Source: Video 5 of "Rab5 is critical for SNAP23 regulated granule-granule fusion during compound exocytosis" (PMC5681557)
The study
The authors use RBL-2H3 cells, a rat mast cell line, to test what the small GTPase Rab5 and the SNARE protein SNAP23 do when secretory granules release their contents.

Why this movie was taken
To film exocytosis in live cells transfected with shRNAs against Rab5A/B/C and with NPY-mRFP, a granule marker. Cells were sensitized with IgE and loaded for 48 h with FITC-dextran, which is dim in acidic granules and brightens when the granule interior becomes less acidic, for example on opening to the medium. Antigen (DNP-HSA, 50 ng/ml) was added at t=0. Leica SP5 confocal, single view, one image every 5 s; the printed clock runs from 0 to about 9 min 53 s, so some file frames are repeats. Scale bar 5 µm. The display is dark, in red to orange-yellow tones; the paper does not say which probe this colour shows (probably FITC-dextran on a heat-type scale, but NPY-mRFP cannot be excluded).

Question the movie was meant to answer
After antigen is added, does the fluorescence in these cells change, and if so when, where, and with what size and duration?

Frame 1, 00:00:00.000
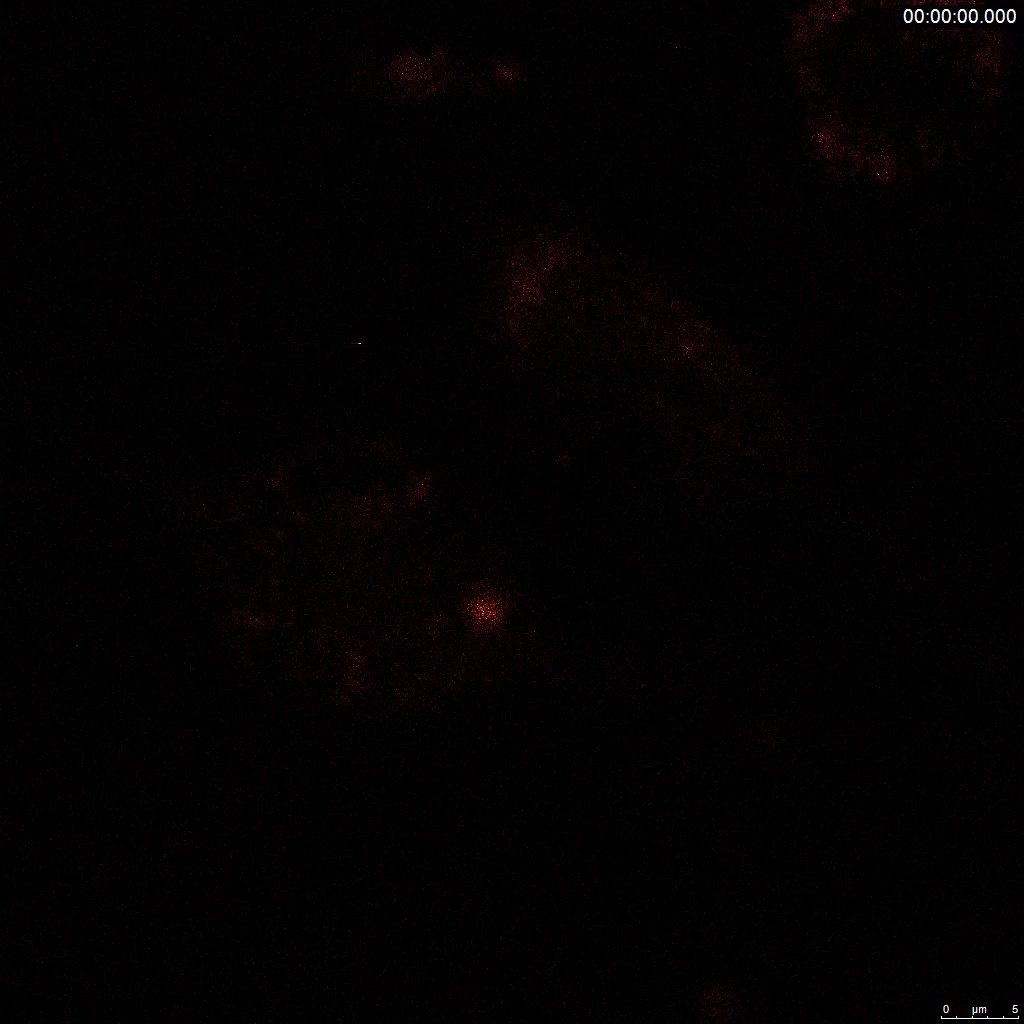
These RBL-2H3 mast cells store mediators in acidic secretory granules, which 48 h of uptake has also filled with FITC-dextran. IgE already occupies their FcεRI receptors, and DNP-HSA, added at this moment, should crosslink them. In mast cells generally, that starts Syk signalling and calcium entry, and SNARE complexes containing SNAP23 then fuse granules with the plasma membrane or with each other. Opening a granule lets protons escape, so FITC brightens [PMC6442490], then fades if the dextran leaves. Rab5 is best known for directing early endosome fusion; in mast cells its silencing also gives more but smaller granules [PMC6442490]. Knocking down all three isoforms asks whether it shapes how granules fuse and release.

At time zero the cells look essentially at rest. Faint, grainy signal fills parts of at least three cells, as expected if most FITC is quenched by low pH, though NPY-mRFP cannot be excluded as the source. One cell at the edge of the field has a dark interior bordered by signal, probably its nucleus. The middle and lower cells are not round: each tapers into a thin, very faint process with a small body at or near its far end, so both appear stretched between adhesions. The lower cell also holds one brighter body at the base of its process, about 2–3 µm across, larger than a typical single granule. It may be a granule cluster, an enlarged or less acidic compartment, or one already open; because it is present from the start, it cannot be credited to antigen.

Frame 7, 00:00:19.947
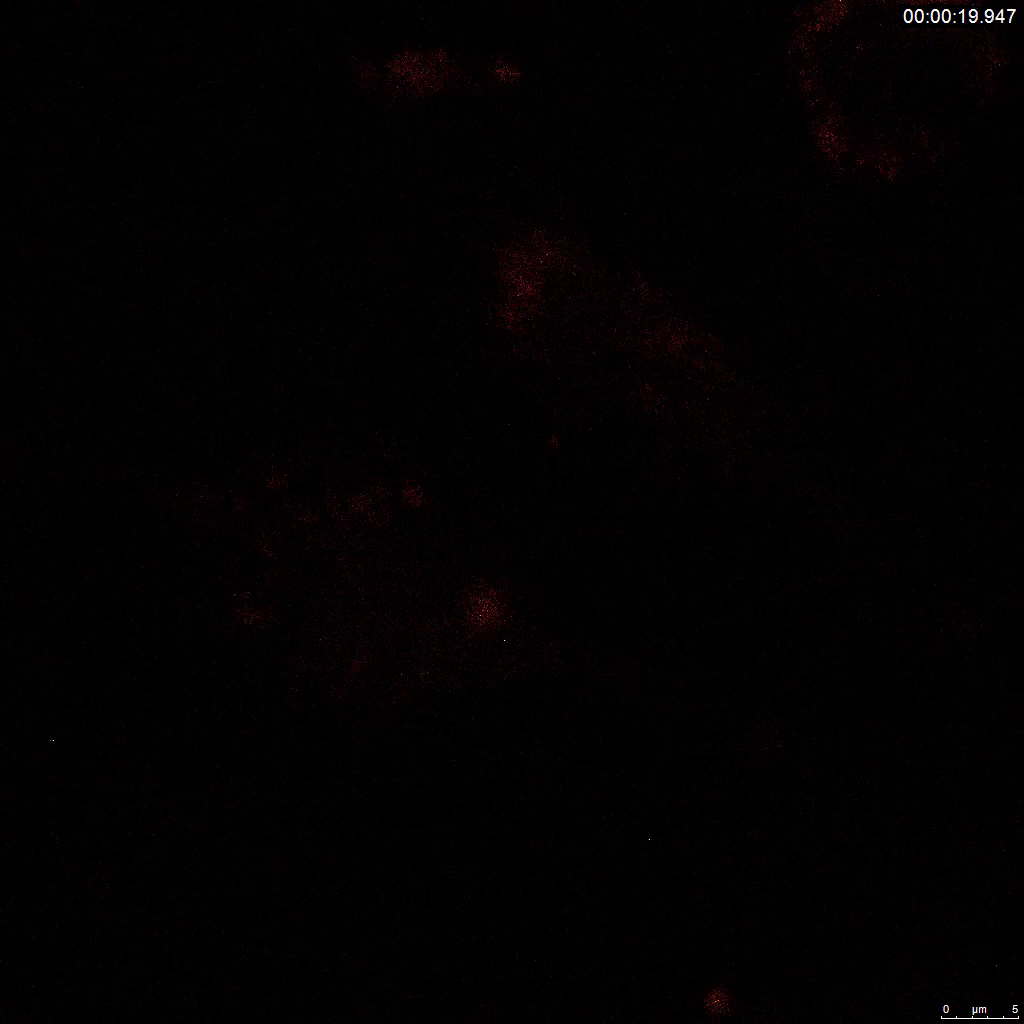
The cells have not visibly begun releasing granules 20 seconds after antigen: no granule flashes, and the faint signal keeps nearly the same distribution in each cell. This fits a lag in which crosslinked FcεRI would be building up Syk and calcium signals. In RBL cells generally, degranulation follows antigen by tens of seconds to minutes, so this silence says nothing yet about losing Rab5.

The large body at the margin of the lower cell stays in place and loses roughly a third of its signal, without first brightening or shedding a visible cloud. Sudden opening of an acidic granule is therefore unlikely here. At the same time the small isolated body near the field's lower edge narrows from about 2 to 1.3 µm and its peak doubles. One body blurring while another sharpens fits a drifting focal plane best, although bleaching or slow dextran loss could add to the fade in the marginal body, and diffuse signal in the cells weakens too.

The middle cell is already pulling gently: the faint body at the far end of its thin process creeps about 2–3 µm toward it. Movement this early may have begun before antigen acted.

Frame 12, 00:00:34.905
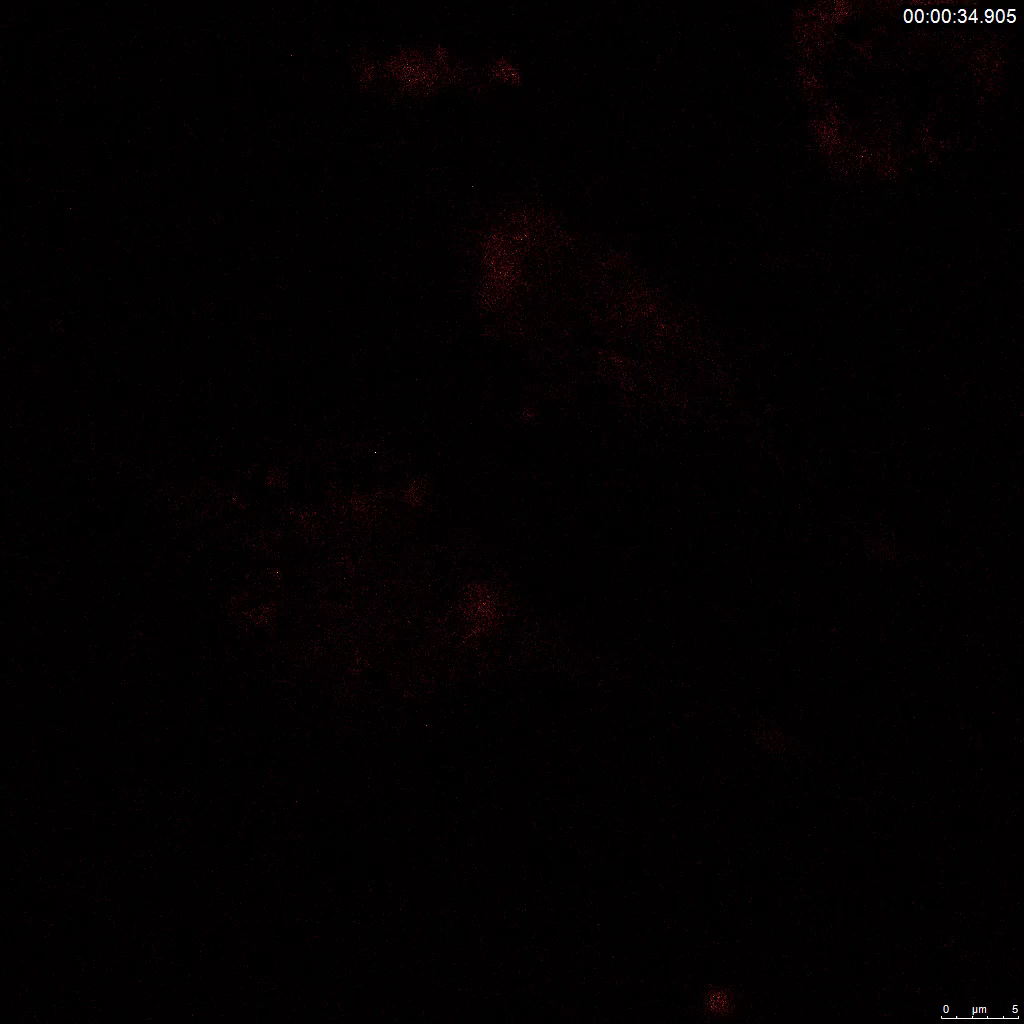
The middle cell lets go at its far end: the faint body at the tip of its thin process, which had crept only slowly until now, jumps roughly 6 µm toward the cell between 30 and 35 seconds, still without any granule opening. The cell's granule-filled regions shift the same way over this interval, about 2 µm at the front and nearly 3 µm at the rear, and a small body between it and the lower cell moves with them. A sudden, fast tip movement with a smaller shift of the cell body is what a stretched process does when its distal adhesion fails and stored tension recoils. The upper and lower cells and the isolated body near the lower edge hold their places, so stage drift is unlikely. FcεRI crosslinking rapidly remodels cortical actin in RBL cells generally and could have triggered the release, but ordinary rear retraction or mechanical disturbance from adding antigen would look the same.

The large body in the lower cell becomes slightly more diffuse and dims a little further, without any compartment brightening sharply and then fading. A change in focus explains this better than release, though loss of its dextran remains possible.

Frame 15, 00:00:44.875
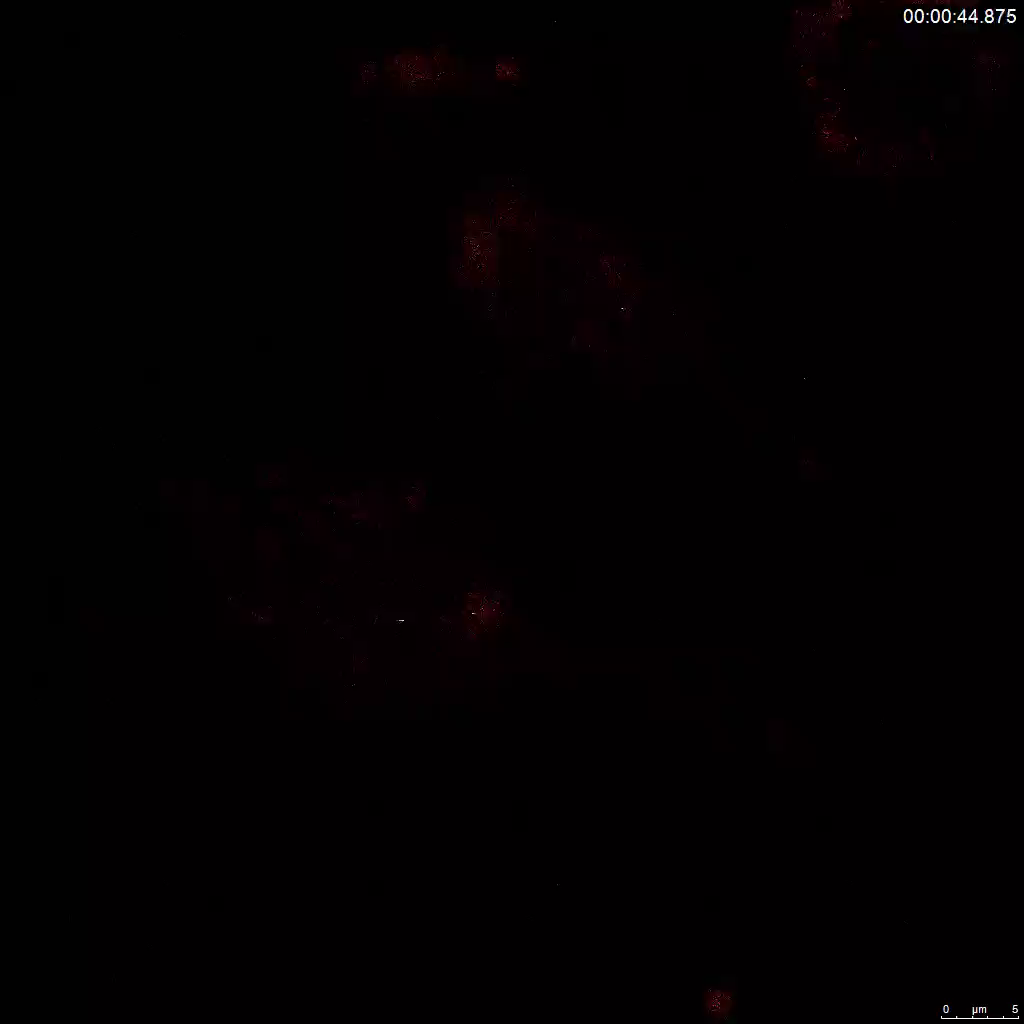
The middle cell keeps recoiling without releasing granules. Its granule-filled regions travel another 2–3 µm over two successive steps, in one direction, while the lower and upper cells stay put. That sustained course weakens the idea of a single jolt from adding antigen.

The body at the tip of its process moves in by about 7 µm in 10 seconds, several times farther than the front of the cell, and part of the thin process is visible pointing from the cell's tapered end toward it. This gradient, with the tip fastest and the front slowest, fits a stretched process whose far adhesion has let go, so that stored tension and probably actomyosin contraction draw it in; a loose fragment is now unlikely. Without an unstimulated comparison, ordinary migration fits as well as FcεRI signalling. The lower cell keeps its own thin process extended, with the small body at its far end in place, so this release belongs to the middle cell alone.

No compartment brightens and then fades like an opening granule. The isolated bright specks are far smaller than a granule and do not persist, and the smoother, dimmer look comes with video compression, so it is not evidence of dextran loss.

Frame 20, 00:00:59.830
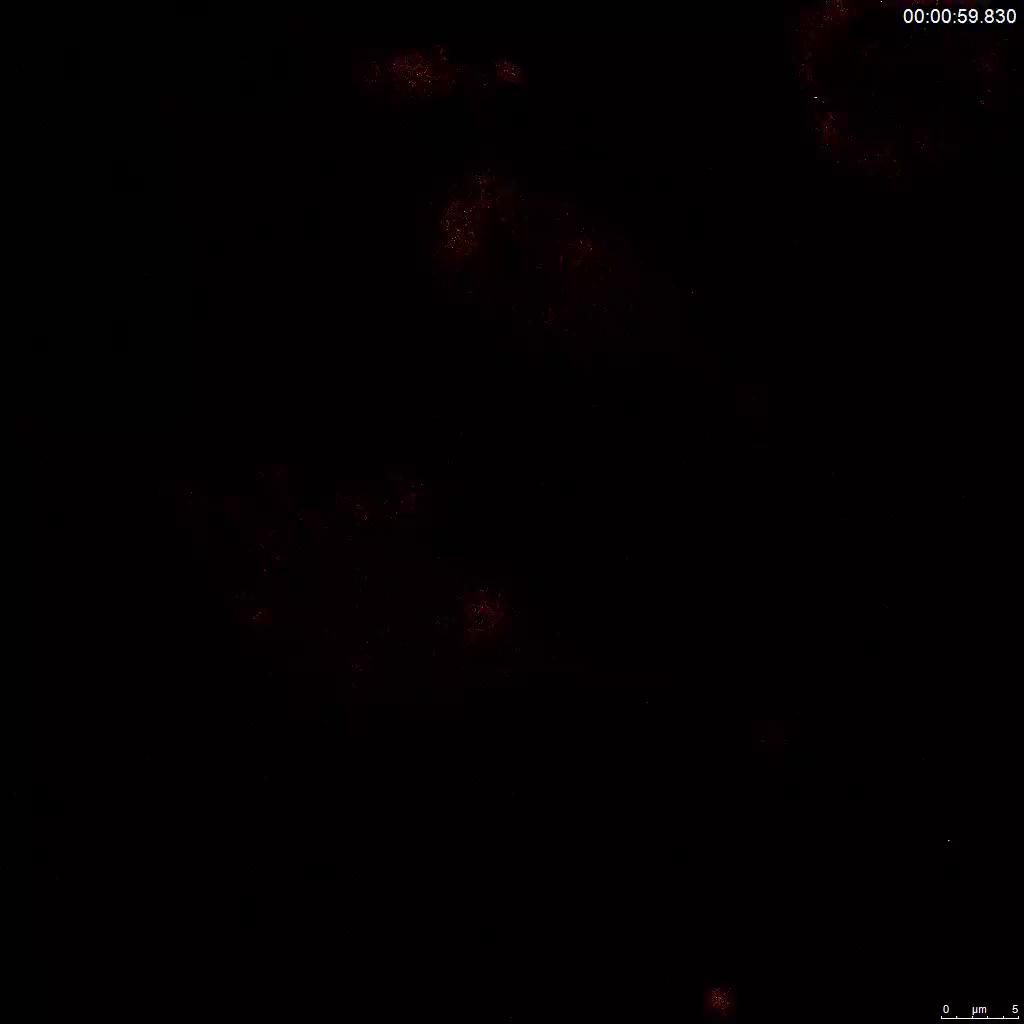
The middle cell keeps pulling itself together, still without releasing granules at one minute. Its leading granule-filled region advances nearly 2 µm and the trailing one slightly more than 2 µm, so the cell shortens a little as it moves. The body at the tip of its process follows by about 6 µm, but slows from roughly 2.5–3 µm to about 1.5 µm per 5 seconds, and the process now shows as a thin, straight extension joining it to the tapered end. Fast movement that then decays is what a stretched process does after losing its far attachment: tension drives a quick recoil, then actomyosin contraction probably draws in the rest more slowly. The visible link makes a loose fragment unlikely; what triggered the release remains uncertain.

The large body in the lower cell stays put and persists, dimming only slightly, while the isolated body near the lower edge continues to sharpen. That pairing favours continued focal drift over dextran loss. Grains look slightly brighter in several cells at once, within the frame-to-frame flicker; no single compartment brightens as an opening granule should.

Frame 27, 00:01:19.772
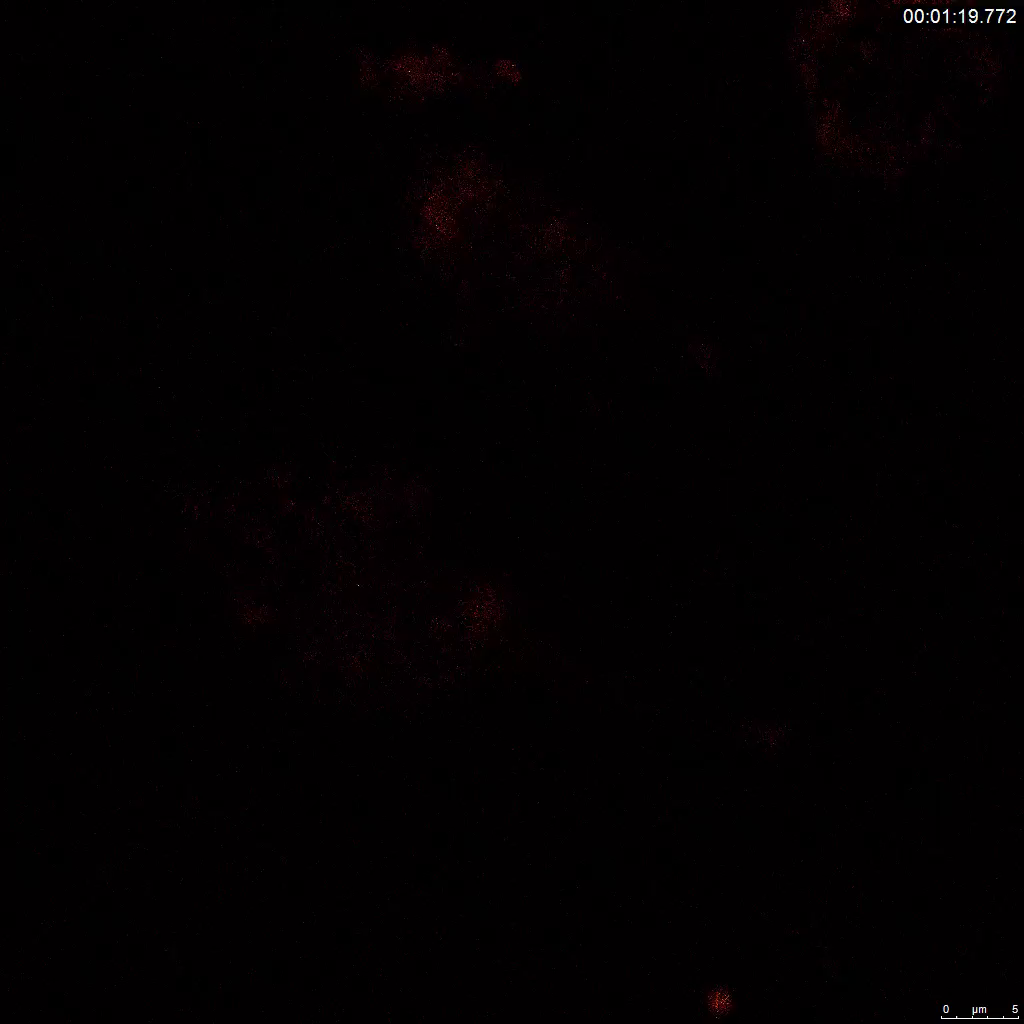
The middle cell is still drawing itself forward, and none of its granules has visibly opened by 80 seconds. Its granule-filled regions advance together by about 1.5–2 µm, so the cell now translates with little further shortening. The tip of its process follows by about 4 µm, its pace falling from roughly 1.7 to under 1 µm per 5 seconds, close to the cell's own speed, and the process shortens to a small body close behind the cell. This continued slowing supports recoil: about 25 µm of process has been drawn in since 25 seconds, and most of the stored tension has probably dissipated, leaving slower actomyosin contraction and the cell's own movement to bring in the rest.

The neighbouring cells stay in place, and the lower cell's process remains extended, so the movement does not look like a field-wide response to antigen. The large body in the lower cell dims by roughly a quarter and broadens slightly, while the isolated body near the lower edge sharpens further, so the focal plane is probably still drifting. Changes in graininess affect all cells together, consistent with frame-to-frame flicker. The granules therefore probably remain closed and acidic, but slow exocytosis or events outside the optical section cannot be excluded, and Rab5's role is untested so far.

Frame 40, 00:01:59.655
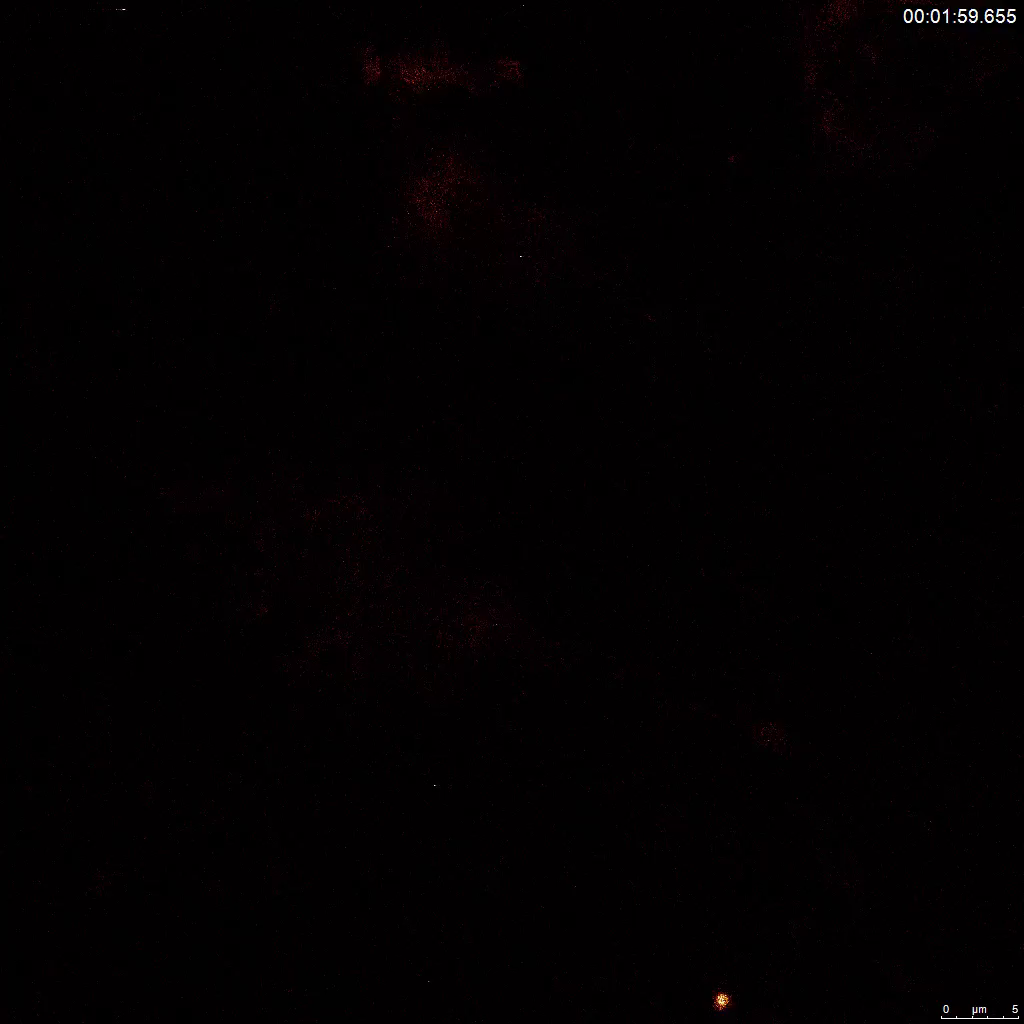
The cells still show no granule opening at two minutes; the plane being sampled moves instead. The isolated body near the lower edge brightens nearly fourfold at its peak, slowly at first and then steeply over the last 25 seconds or so, while tightening from about 1.1 to 0.7 µm at half height. Its summed signal rises only about 1.5-fold, so most of the gain comes from the same signal being gathered into a sharper spot. Over the same 40 seconds the lower cell's large marginal body loses about half its remaining signal and spreads into a haze, the lower and nucleus-bordered cells become more diffuse, and the uppermost cell stays crisp. These opposite changes in separate structures fit a focal plane drifting toward the isolated body, as it has since the start, better than proton leakage from one granule or dextran loss from another. No cell outline surrounds the isolated body, so it could be a granule in an unseen thin edge or extracellular debris.

The lower cell's thin process and the small body at its end show more clearly as this plane is reached, so that cell still looks anchored there. The middle cell's leading region advances only about 1 µm in 40 seconds, so its movement is nearly spent. Its process tip has faded from view, leaving full retraction unconfirmed.

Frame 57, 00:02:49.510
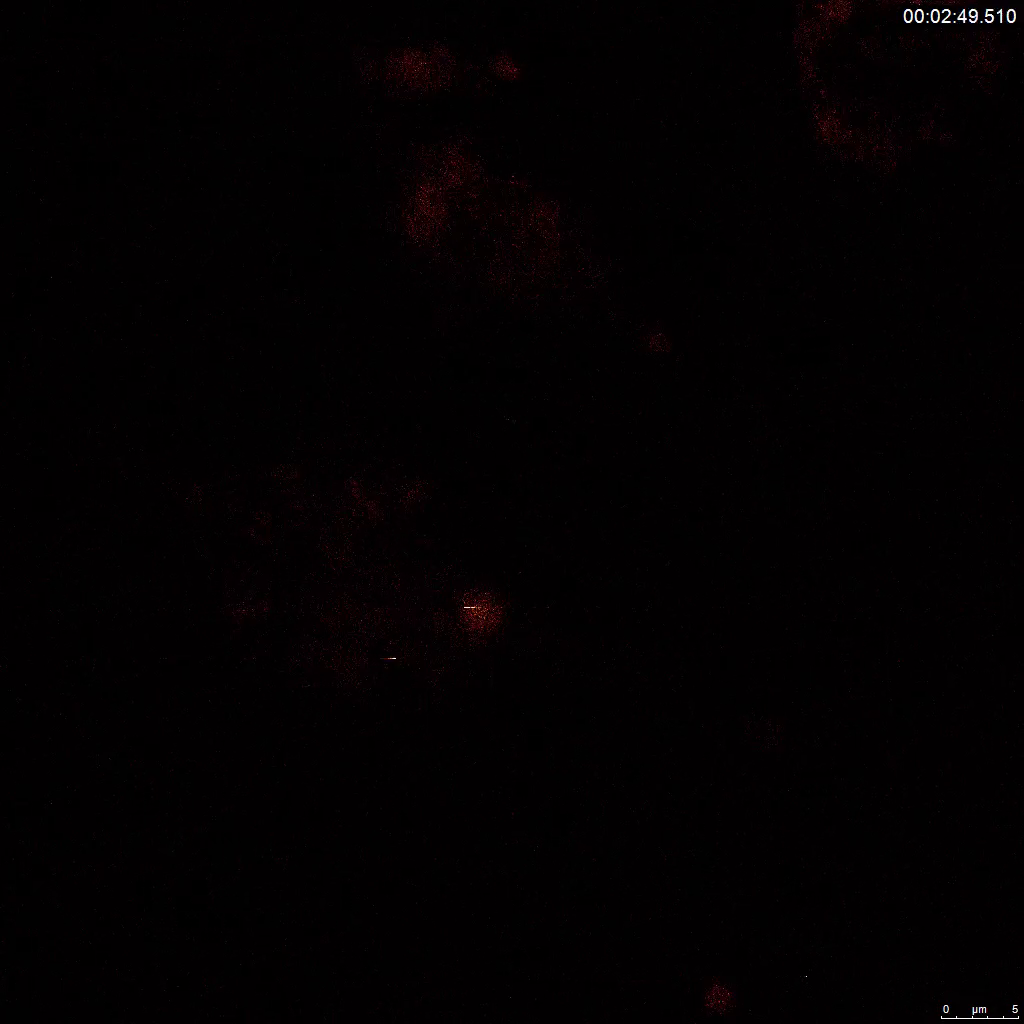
The cells still show no convincing granule opening at nearly three minutes; what changes is the depth being sampled. Until about 2:40 the isolated body near the lower edge stays small and bright while the cells stay faint. Within the next 10 seconds it dims and widens, just as the lower cell's large marginal body returns and signal again outlines probable nuclei in the middle and nucleus-bordered cells. Dextran release could dim one body, but not restore structures in separate cells, so a rapid reversal of the earlier focal drift explains this best.

The marginal body returns within about half a micrometre of where it was, so the compartment probably persisted throughout. The thin streak across it is one scan line wide, too narrow for a granule.

A small body, probably the middle cell's process tip, reappears about 5 µm beyond its tapered end, with a faint trace of process between them, so retraction remains incomplete. It lies only about 3 µm from where it was last clear, so little recoil has happened out of view. The lower cell's process and its end body weaken as the plane shifts, which need not mean that the process has retracted.

